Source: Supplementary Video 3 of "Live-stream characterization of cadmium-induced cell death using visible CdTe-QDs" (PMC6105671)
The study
The authors give fluorescent cadmium telluride quantum dots (CdTe-QDs, with -COOH surface groups) to human fibroblast-like synoviocytes grown from the joint tissue of rheumatoid arthritis patients. They ask whether the dots' own fluorescence can be used to follow cadmium inside cells, and the cells' response to it, over time.

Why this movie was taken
To follow synoviocytes in the presence of CdTe-QDs over a long period. The listing says ten synoviocytes, one image every 30 min for 48 h. The printed clock reads 10.00 h in the first frame and 58.00 h in the last; its zero point is not stated. Single panel: grey appears to be a transmitted-light image, and red is presumably QD fluorescence (no colour key is given). QD size and dose, microscope and scale are not stated for this movie. The match rests on the 48 h clock span; the file's caption gives no number, and the file may join several sequences, so the clock could restart.

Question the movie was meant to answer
In synoviocytes kept with CdTe-QDs, where is the QD signal, and do the signal and the cells' appearance change over time?

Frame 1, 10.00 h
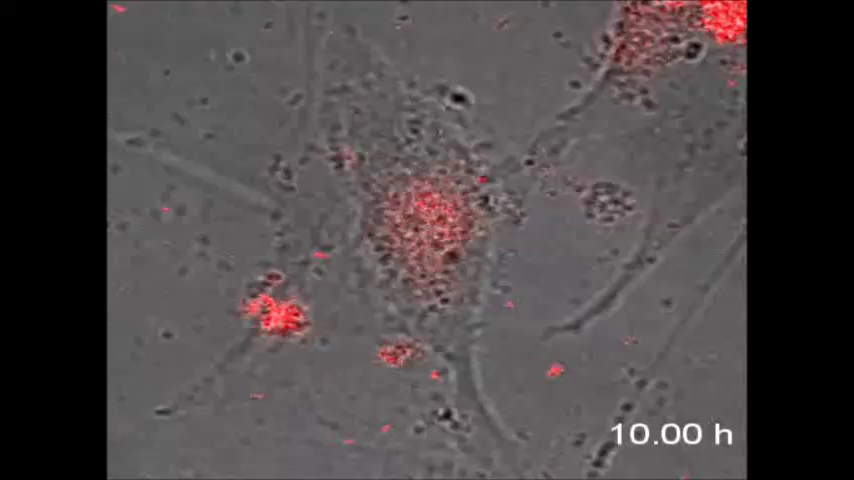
Fibroblast-like synoviocytes line the joint, where they secrete lubricating hyaluronan and remodel matrix; in rheumatoid arthritis they become invasive and inflammatory. In culture they adhere, spread and extend long processes. Many cell types take up carboxylated nanoparticles by endocytosis and traffic them through endosomes to lysosomes near the nucleus. There, acid and oxidation can erode CdTe, dimming the dots and freeing Cd²⁺, which binds thiols and stresses mitochondria. The experiment tests how long cells hold the dots and whether they stay healthy, with one caveat: fluorescence reports intact emitting dots, so lost signal could mean degradation, quenching, export or dilution by division.

At 10 h the synoviocytes already carry dots. The central cell is still flat and attached, with long, thin processes, and its QD signal is concentrated over its granule-rich middle while its processes are nearly free of it. That pattern fits dots gathered in perinuclear endosomes and lysosomes, although this overlay cannot exclude dots stuck to the surface. A neighbour at the field's edge is also loaded, beside a much brighter mass. The compact, intense clusters nearby are probably QD aggregates, cell fragments or a rounded cell, and the isolated specks probably dots on the substrate. No cell is clearly dying, but the abundant dark granules may be vesicles or early stress.

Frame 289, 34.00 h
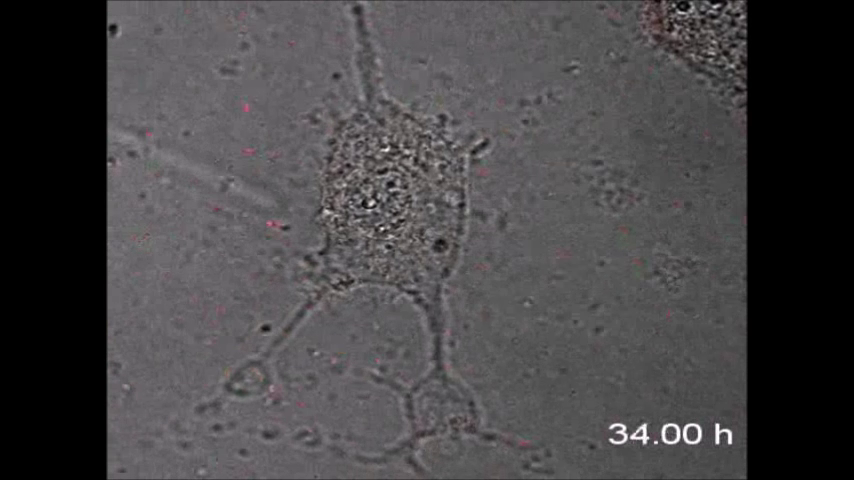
The central synoviocyte has collapsed and probably died, losing its dots as it did so. Through 13.5 h it stays spread and its QD signal does not fade, gathering into coarser clusters that fit continued packing into endosomes and lysosomes. By 15 h about two-thirds of that signal is gone and the margins are drawing in; by 15.5 h almost none is left. At 16.5-18.5 h the body has vacuole-like spaces and a smooth, clear bulge along one side, probably membrane lifted by water entry, and thin branched strands stay anchored where it had been spread. By 21.5 h the interior is coarse and granular, and it then barely changes through 34 h, as expected of a dead cell rather than a resting one.

The neighbour draws in later; it is still bright at 21.5 h and fades to a faint rim by about 26 h. Steady emission followed by sudden, staggered loss argues against bleaching as the whole cause, and no division is seen to dilute the dots. Rupture of lysosomes or the cell membrane, with dots leaking or eroding to release Cd²⁺, could link dimming to death, but loss and collapse share the same two hours. A small drop between 28 and 29 h also dims the background, so it is an imaging change. Without obvious fragmentation a necrosis-like death seems likelier, although CdTe dots drive mainly apoptosis with shrinkage and detachment in L929 fibroblasts [PMC3618428].

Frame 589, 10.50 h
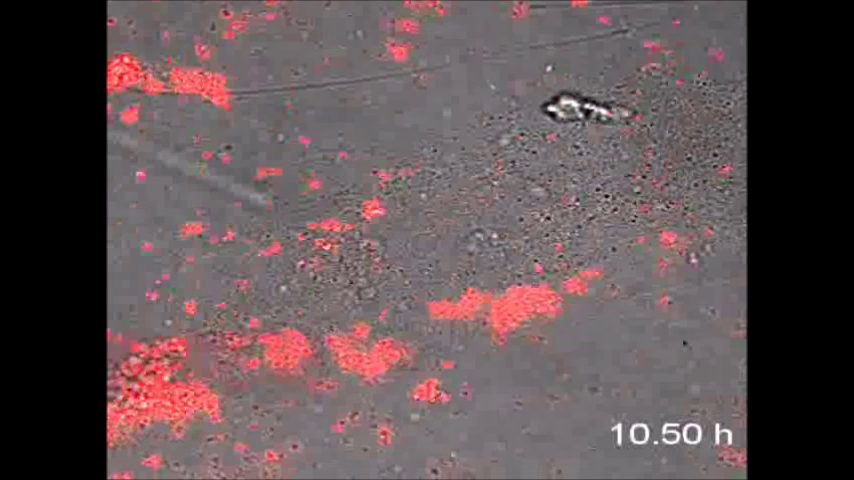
The first synoviocyte stays a corpse: from 34 to 55 h its granular body and anchored strands hold their shape, with no re-spreading, and no lasting QD signal returns. Only isolated specks come and go, probably drifting debris or dots. The neighbour is equally static, with a faint rim of signal. This strengthens the case for death, and the lack of later fragmentation still favours a necrosis-like form.

The movie then restarts at 10.5 h with different cells, so the abundant signal is not recovery. Here a broad, flat synoviocyte appears still attached, with a smoother, probably nuclear area amid many dark granules. Its granular cytoplasm carries only sparse dots, while most signal lies in large patches along its margin and beyond. Those patches are probably aggregates on the cell or substrate, or loaded parts of neighbours, so total brightness overstates uptake. The granules could be endosomes and lysosomes or early stress; the refractile body nearby may be a dead cell or debris.

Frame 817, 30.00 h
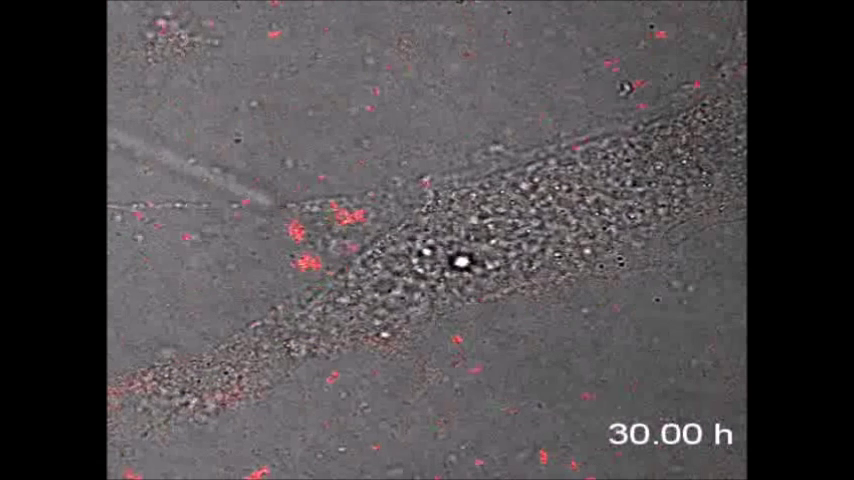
The second synoviocyte follows the first into collapse, but here the order is clear: QD signal falls for hours before the cell retracts. The patches along its margin shrink and dim largely in place from 10.5 h to a faint remnant by 20 h, while the cell stays broad. Vacuole-like spaces become conspicuous from 16.5 h. Then, between 20 h and 20.5 h, the cell draws abruptly into a narrow, sharply bounded band, leaving a beaded strand where it was probably anchored. Retraction this sudden suggests that tension already in the cytoskeleton pulled free once adhesions gave way. Its coarse granular body then hardly changes through 30 h, so it has probably died, again without obvious fragmentation.

Fading in place fits erosion or quenching of dots, though bleaching or dispersal remains possible. Released Cd²⁺ could injure lysosomes and mitochondria and later fail adhesion, but dimming before collapse does not prove that cause. Residual signal along the shrunken body supports some patches being cell-associated; the earlier refractile body was probably loose debris, since it is gone by 14 h.

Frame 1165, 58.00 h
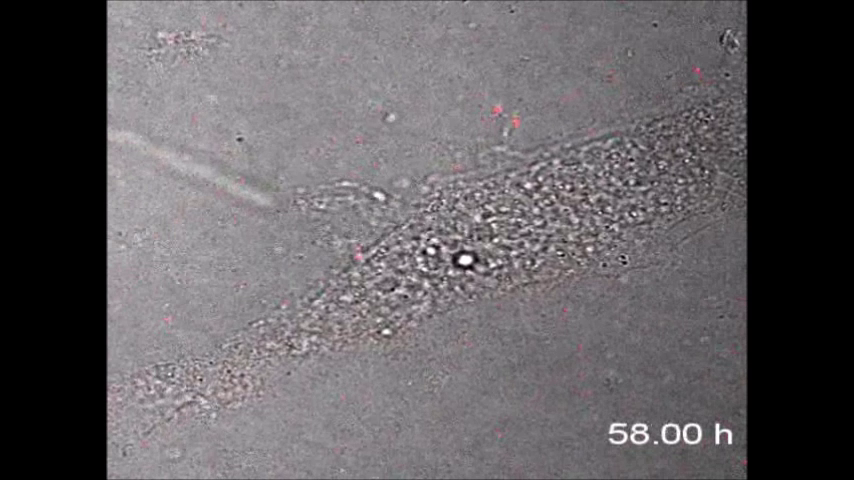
The second synoviocyte stays dead through 58 h: its granular body keeps its outline and bright inclusions for 28 h, with no re-spreading or division. Its beaded strand does not last. It runs far from the body at 30 h, is patchy by 34-38 h, has shortened to remnants by 44 h, and only a stump remains from 49 h. An unrepaired process probably decays and detaches this way, while the body itself still shows no apoptotic-like break-up.

QD signal declines further. The clusters beside the body persist at 34 h but shift and shrink, and are nearly gone by 44 h, so they were probably loosely attached aggregates; the faint signal at the cell's tapered end also wanes. Specks away from the cell thin out too, which weakens the case for lysosomal erosion as the sole cause: dissolution in medium, bleaching or dispersal could contribute. Death therefore outlasts visible fluorescence, and dim dots do not mean cadmium has left.

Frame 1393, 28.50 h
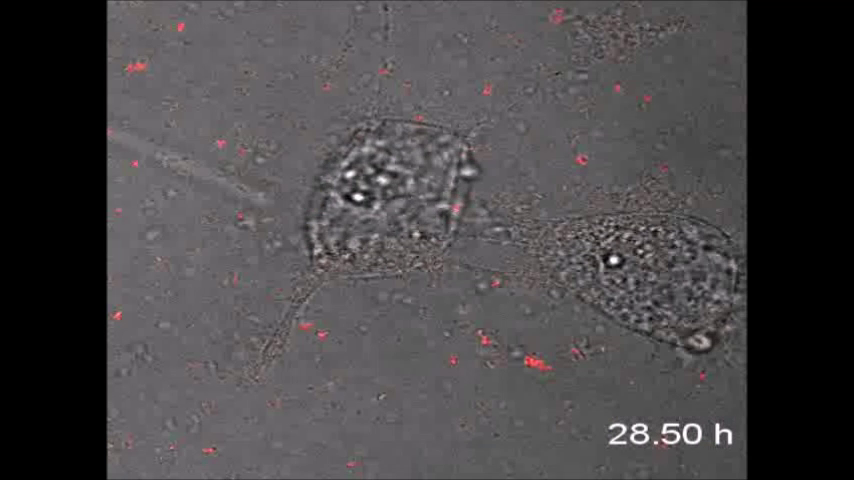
The movie restarts with a third synoviocyte, which contracts first and then swells as it dies. At 10 h it is flat, with long processes and dense QD patches over and around it, and its spread neighbour carries a dense labelled mass. By 13.5 h the third cell is a compact, granular body that still holds more than half its signal. A clear bulge appears at its margin at 16 h and covers about half the body by 17 h; by 18-19 h the cell is a smooth, rounded sac with a paler interior. The neighbour draws into a sharply bounded bag between 17 and 18 h. This resembles oncosis: failing ion pumps probably let in Na⁺ and water, lifting membrane off the cytoskeleton. The sac is smaller and more angular by 21-23 h, then nearly static through 28.5 h, with an anchored strand and granular cytoplasm at its base. Partial deflation through a leaky membrane is plausible, though permeability was not tested.

The body's remaining signal falls close to background in the same hour that it balloons. Vesicle or membrane rupture could disperse the dots, although the rising sac may also carry them out of focus. Off-cell clusters remain bright at 19 h and then thin out too, keeping bleaching, dissolution and drift in play. A passing shadow hides the cells only at 13 h and is probably a bubble or debris.

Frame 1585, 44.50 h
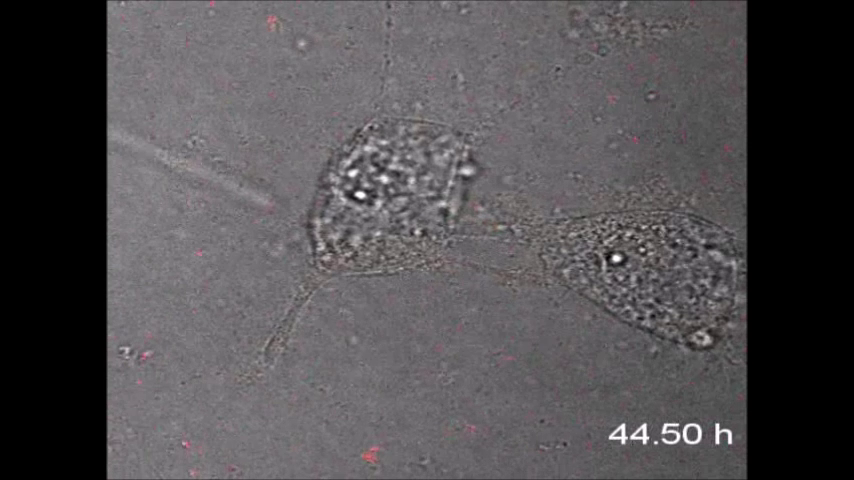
Both cells stay dead, and the active processes that would reshape them have stopped. From 28.5 to 44.5 h the swollen third synoviocyte and its bag-like neighbour keep their outlines, and even their bright inclusions hold position. Living fibroblasts shuttle vesicles and ruffle their edges using ATP, so this stillness fits energy failure. The sac neither swells nor shrinks further, so its deflation ended by about 23 h. Water and ions have probably equilibrated across a leaky membrane, while cross-linked proteins and adhesions to the substrate hold the shell in shape. The anchored strand and the granular bridge between the cells also persist, so decay of processes is not uniform: the second cell's strand was lost over a similar span.

The bodies regain no lasting QD signal. Specks outside them keep changing place, and clusters beside the cells at 39.5 and 42 h are each gone by the next view. These are probably drifting aggregates rather than release from the corpses, making dispersal a stronger explanation for off-cell loss and those particles a poor bleaching control.

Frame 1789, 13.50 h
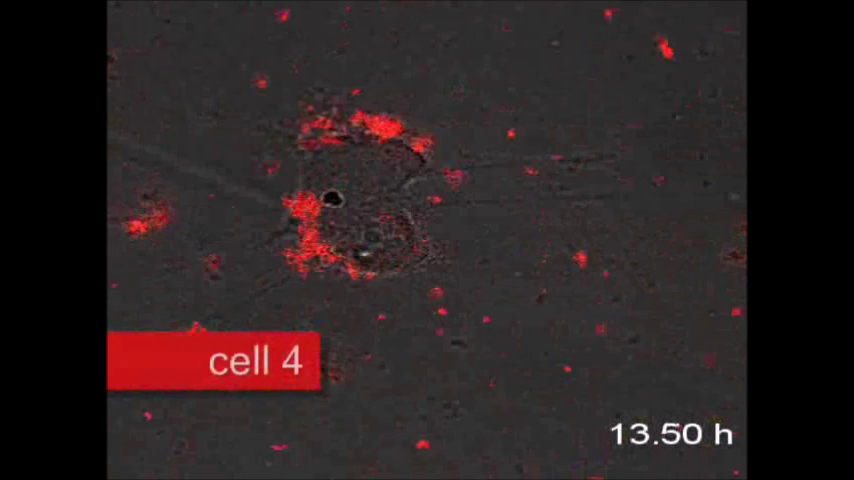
The third synoviocyte and its neighbour stay inert through 56 h, with sac, strand and inclusions unchanged, so neither recovers. A QD cluster near them at 50 h is gone by 54 h, another sign of drift.

The movie then restarts with a fourth synoviocyte, which rounds up while dots are still bright. At 10.5 h it is flat, with long processes and heavy QD patches along one flank. By 13.5 h it is a compact, lobed body, leaving thin parallel strands where its processes lay, probably retraction fibres held by old adhesions. Actomyosin pulling against failing adhesions would do this; the smooth lobes may be early swelling, but death is not yet established.

The patches shrink but still edge the body, whose interior is nearly free of signal. Complete signal loss therefore need not precede collapse, unlike the fade-first order in the second cell. Cd²⁺ from partly eroded dots could still contribute, but so could membrane injury by surface aggregates. The distant large mass has also vanished, so drift again confounds the dimming.

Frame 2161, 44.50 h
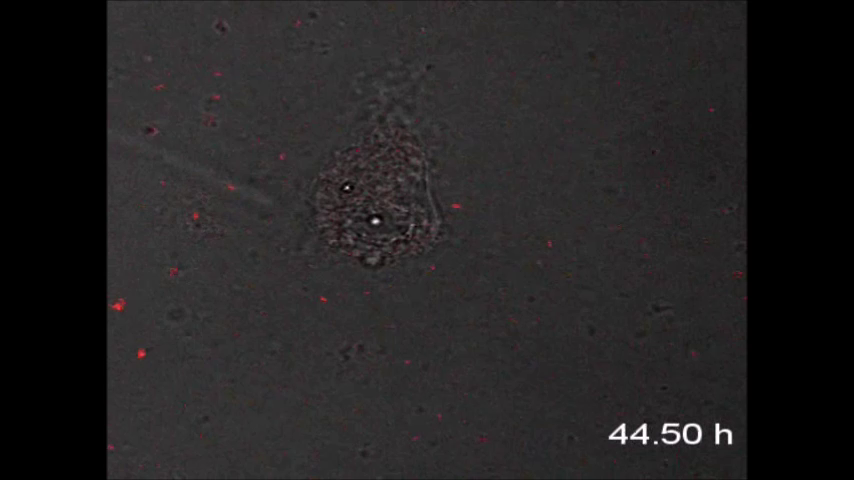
The fourth synoviocyte blebs, balloons into a sac and then deflates, and has probably died. Its flank patches lose about half their signal between 13.5 and 15.5 h, leaving mainly a remnant on the upper edge. At 18-18.5 h clear, thin-walled bulges edge the still broad body, probably blebs where membrane has lifted off the cortex under internal pressure. By 20.5 h the whole cell is a smooth, nearly circular sac with a paler interior, held for about 2 h. This resembles the third cell and fits water entry after ion pumps fail. The sac is shrinking by 23 h and by about 25 h is a smaller, coarsely granular body, as expected if a leaky membrane releases the pressure. It then barely changes through 44.5 h: two refractile inclusions hold position, and there is no re-spreading or apoptotic-like fragmentation.

Most fluorescence is therefore lost before the swelling. Granular material stays beside the cell's upper edge after its dots dim, so detachment cannot explain all the loss; erosion, quenching or bleaching must contribute. An off-cell cluster also fades by 18.5 h while granules remain there, so dimming need not require lysosomes. Released Cd²⁺ could drive this death, but free cadmium is not seen. The remaining specks still shift between views, so drift continues too.

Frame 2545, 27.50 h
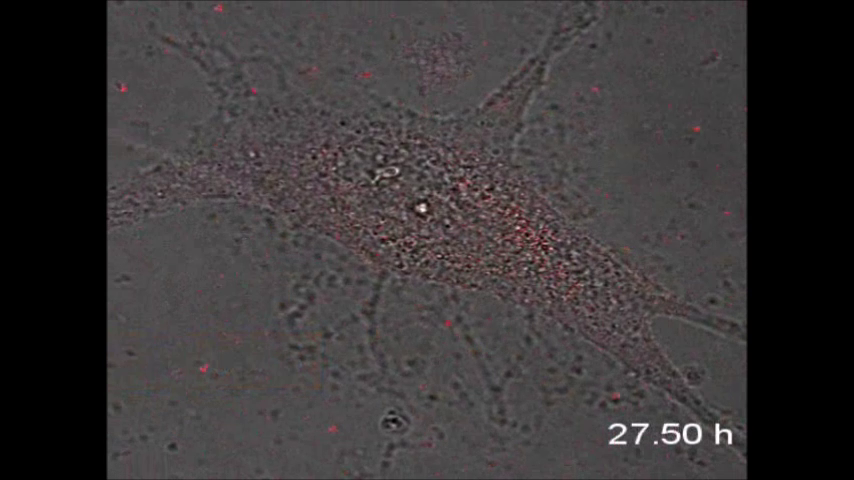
The fifth synoviocyte (the fourth stays inert through 55 h before the restart) probably dies while still spread, without the collapse seen in the others. At 11.5 h it is broad, with smooth, sharp margins, and punctate QD signal fills much of its granular cytoplasm, fitting endosomes and lysosomes better than the large off-cell patches do. That signal fades gradually through 15 h. Then, between 15 and 16 h, it drops by about another third, the bright margins flatten, refractile inclusions appear and the fine side branches start to break into beads, as when membrane and cytoskeleton fail together. Its outline and inclusions then hold position through 27.5 h, suggesting that ATP-driven transport has stopped, though a focus shift could also soften the edges. Rapid energy failure might leave actomyosin unable to pull the cell in, so retraction is not required for death.

An aggregate beside the cell dims smoothly over the same hours, with no such drop, while its granular material remains. Erosion, quenching or bleaching therefore acts outside cells, and the extra loss inside probably marks rupture or a sudden change in the cytoplasm. Puncta on one side of the cytoplasm outlast the aggregate, so lysosomes need not speed the loss.

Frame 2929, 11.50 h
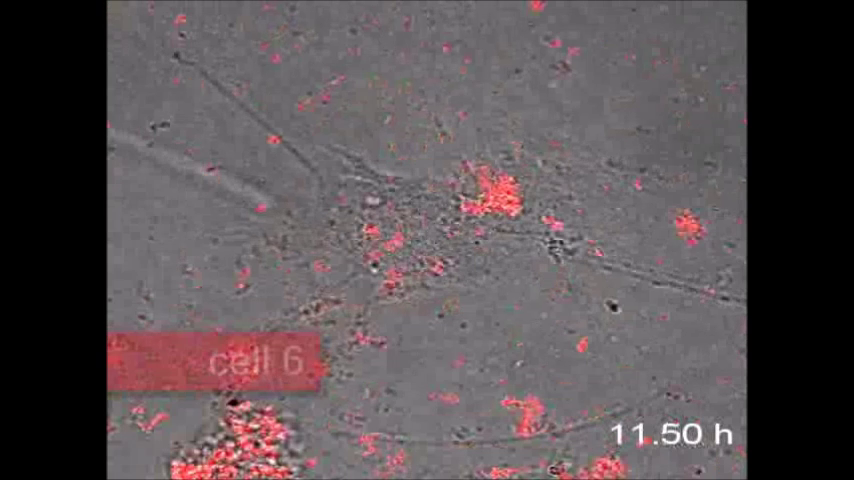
The fifth synoviocyte stays dead without ever retracting: through 54 h its spread outline, beaded side branches and granular cytoplasm hold in place, as though proteins fixed by old adhesions keep the shape. Its remaining QD puncta, grouped on one side, dim in one step between 28 and 29 h, when the background darkens and the fourth cell's field had dimmed at the same clock time, so that loss is mostly an imaging change. Before and after it they hardly fade and leave faint traces at 54 h, as expected of dots that an inert cell no longer moves or processes. The aggregate beside the cell thins to almost nothing. Its material therefore did not persist, so late dissolution or dispersal may join the earlier dimming in place.

The movie then restarts with a sixth synoviocyte, at 11.5 h still thin and spread with long, straight processes. A dense QD patch overlies one margin and smaller clusters its granular centre; uptake and surface attachment cannot be separated. Similar clusters lie off the cell, and the large granular mass nearby is probably an aggregate or a loaded cell remnant that drifts.

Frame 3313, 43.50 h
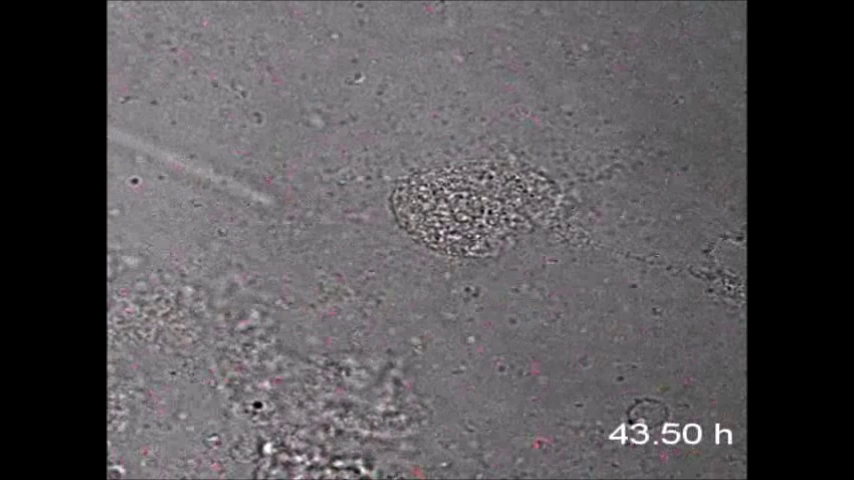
The sixth synoviocyte also rounds up, bulges and probably dies, losing its last QD signal as it compacts. By 13.5 h its spread cytoplasm has drawn into a broad, sharply edged body, with dimmer dots still lying over it, which suggests that some patches were carried in with the cell, whether internalised or surface-bound. At 16-16.5 h clear, thin-walled bulges edge that body, probably where failing volume control has lifted membrane off the cortex. By 17.5 h the bulges have merged into a smooth margin, and by 19 h the body is smaller and coarsely granular, with only scattered signal. This resembles the fourth cell's partial fading, bulging and compaction, but no full round sac forms. The body then stays inert through 43.5 h, while its long process turns beaded and patchy, decaying without repair.

The large granular mass also loses most fluorescence by 22.5 h, yet abundant granular material persists there to 43.5 h. Erosion, quenching or bleaching therefore probably acts outside this cell too, although the mass shifts and spreads, so the same particles cannot be followed. Released Cd²⁺ remains a plausible, unseen cause of death.

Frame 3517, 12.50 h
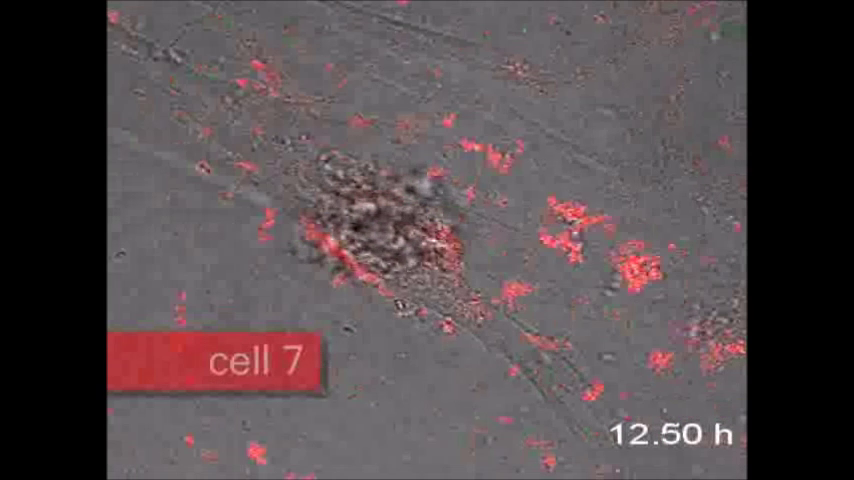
The sixth synoviocyte stays inert through 57.5 h, its compact granular body keeping the same outline with no re-spreading or fragmentation. Its thin, beaded strand still reaches the small granular remnant beside it, so decay of the process has slowed, perhaps because old adhesions still hold what is left. The neighbouring granular material also remains, with only weak, shifting specks of signal. Visible material thus long outlasts fluorescence, though its cadmium content is unknown.

The movie then restarts with a seventh synoviocyte, an elongated cell with long processes leaving both ends. At 10 h its thick, coarsely granular middle is covered by intense QD signal. By 12.5 h about three-quarters of that signal has gone, first from the centre, while the dark granular mass is still there and a glow persists along the flanks. The dots over this mass have therefore dimmed largely in place, by erosion, quenching or bleaching, and dense granules no longer mean bright dots. The mass could be crowded vesicles, an aggregate lying on top, or both. Large bright clusters also lie off the cell, so uptake cannot be judged from total signal. Death is not established here.

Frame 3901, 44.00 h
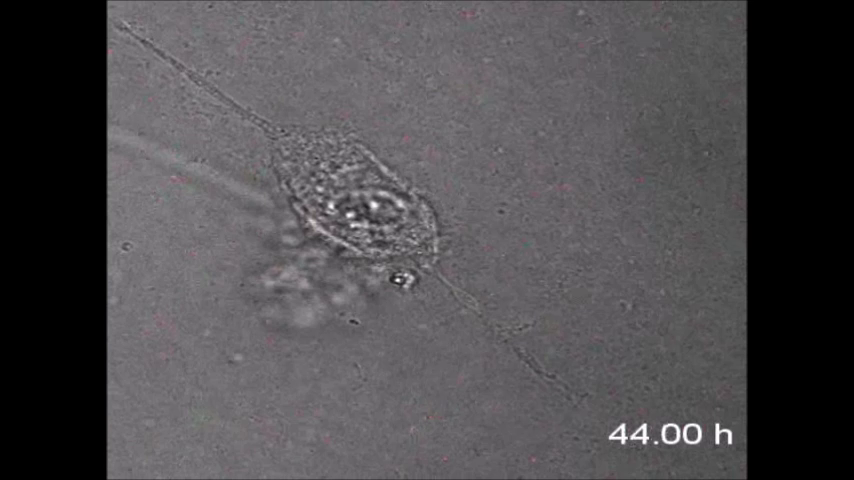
The seventh synoviocyte contracts into a spindle-shaped body and probably dies, with mild swelling of one margin but no blebbing. By 14 h only weak flank signal remains while the cell is still broad. At 15.5 h a smooth, clear edge lifts along one side, and by 16.5 h the body is sharply bounded and encloses an oval, probably nuclear region with refractile inclusions, while its processes have narrowed to thin strands. Dimming therefore precedes the shape change here. Outline, inclusions and strands then hold through 44 h, fitting energy failure; the intact oval region argues against apoptotic nuclear break-up. Fine processes, probably from neighbours, are still visible at 19 h and gone by 23 h.

The dark material over the cell thins from 14 h, and a loose, out-of-focus clump lies along its flank by 16.5 h. It was therefore probably at least partly an overlying aggregate that slid off, though extruded cell contents are possible. The clump carries little QD signal, so visible material again outlasts emission. A faint flank signal remains until 28 h and mostly disappears in the step that also dims the background by 29 h, so its late loss cannot be read as erosion. Cd²⁺ release remains inferred.

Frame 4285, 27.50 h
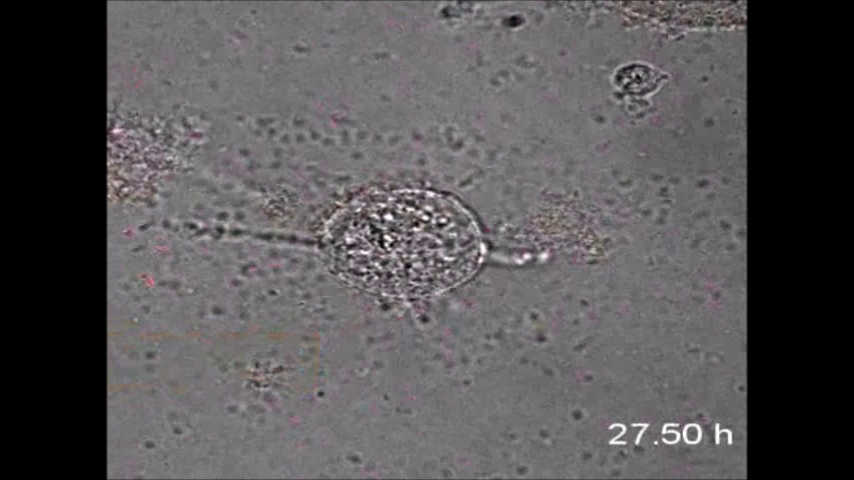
The eighth synoviocyte (the seventh stays inert through 55 h before the restart) rounds up and probably dies between 13 and 15 h, after most of its fluorescence has gone. At 11 h it is a taut spindle with long processes from both ends, and bright dots cover its upper margin and several flanking clusters. By 13 h it is still a spindle but its signal is about a quarter of that at 10 h. At 14 h its body is widening, and by 15 h it is a smooth, nearly circular sac packed with coarse granules. One process has become a row of beads and the other a short, refractile stub, suggesting broken cytoskeleton and local swelling. Failed adhesion plus contraction would round the body, and water entry may help. It then stays static through 27.5 h, as if energy has failed. A neighbour's long curved process pulls back from 13 to 17.5 h behind a blunt, swollen tip, so contraction still works there.

The aggregates give the clearest evidence yet of dimming without removal: their granular masses remain although fluorescence is nearly gone by 17.5 h, and the one farthest from the cell fades only a little more slowly than the cell itself. Another now lies closer to the body, probably pulled in by the retracting process. Erosion, quenching or bleaching outside the cell is therefore likely, while Cd²⁺ remains inferred.

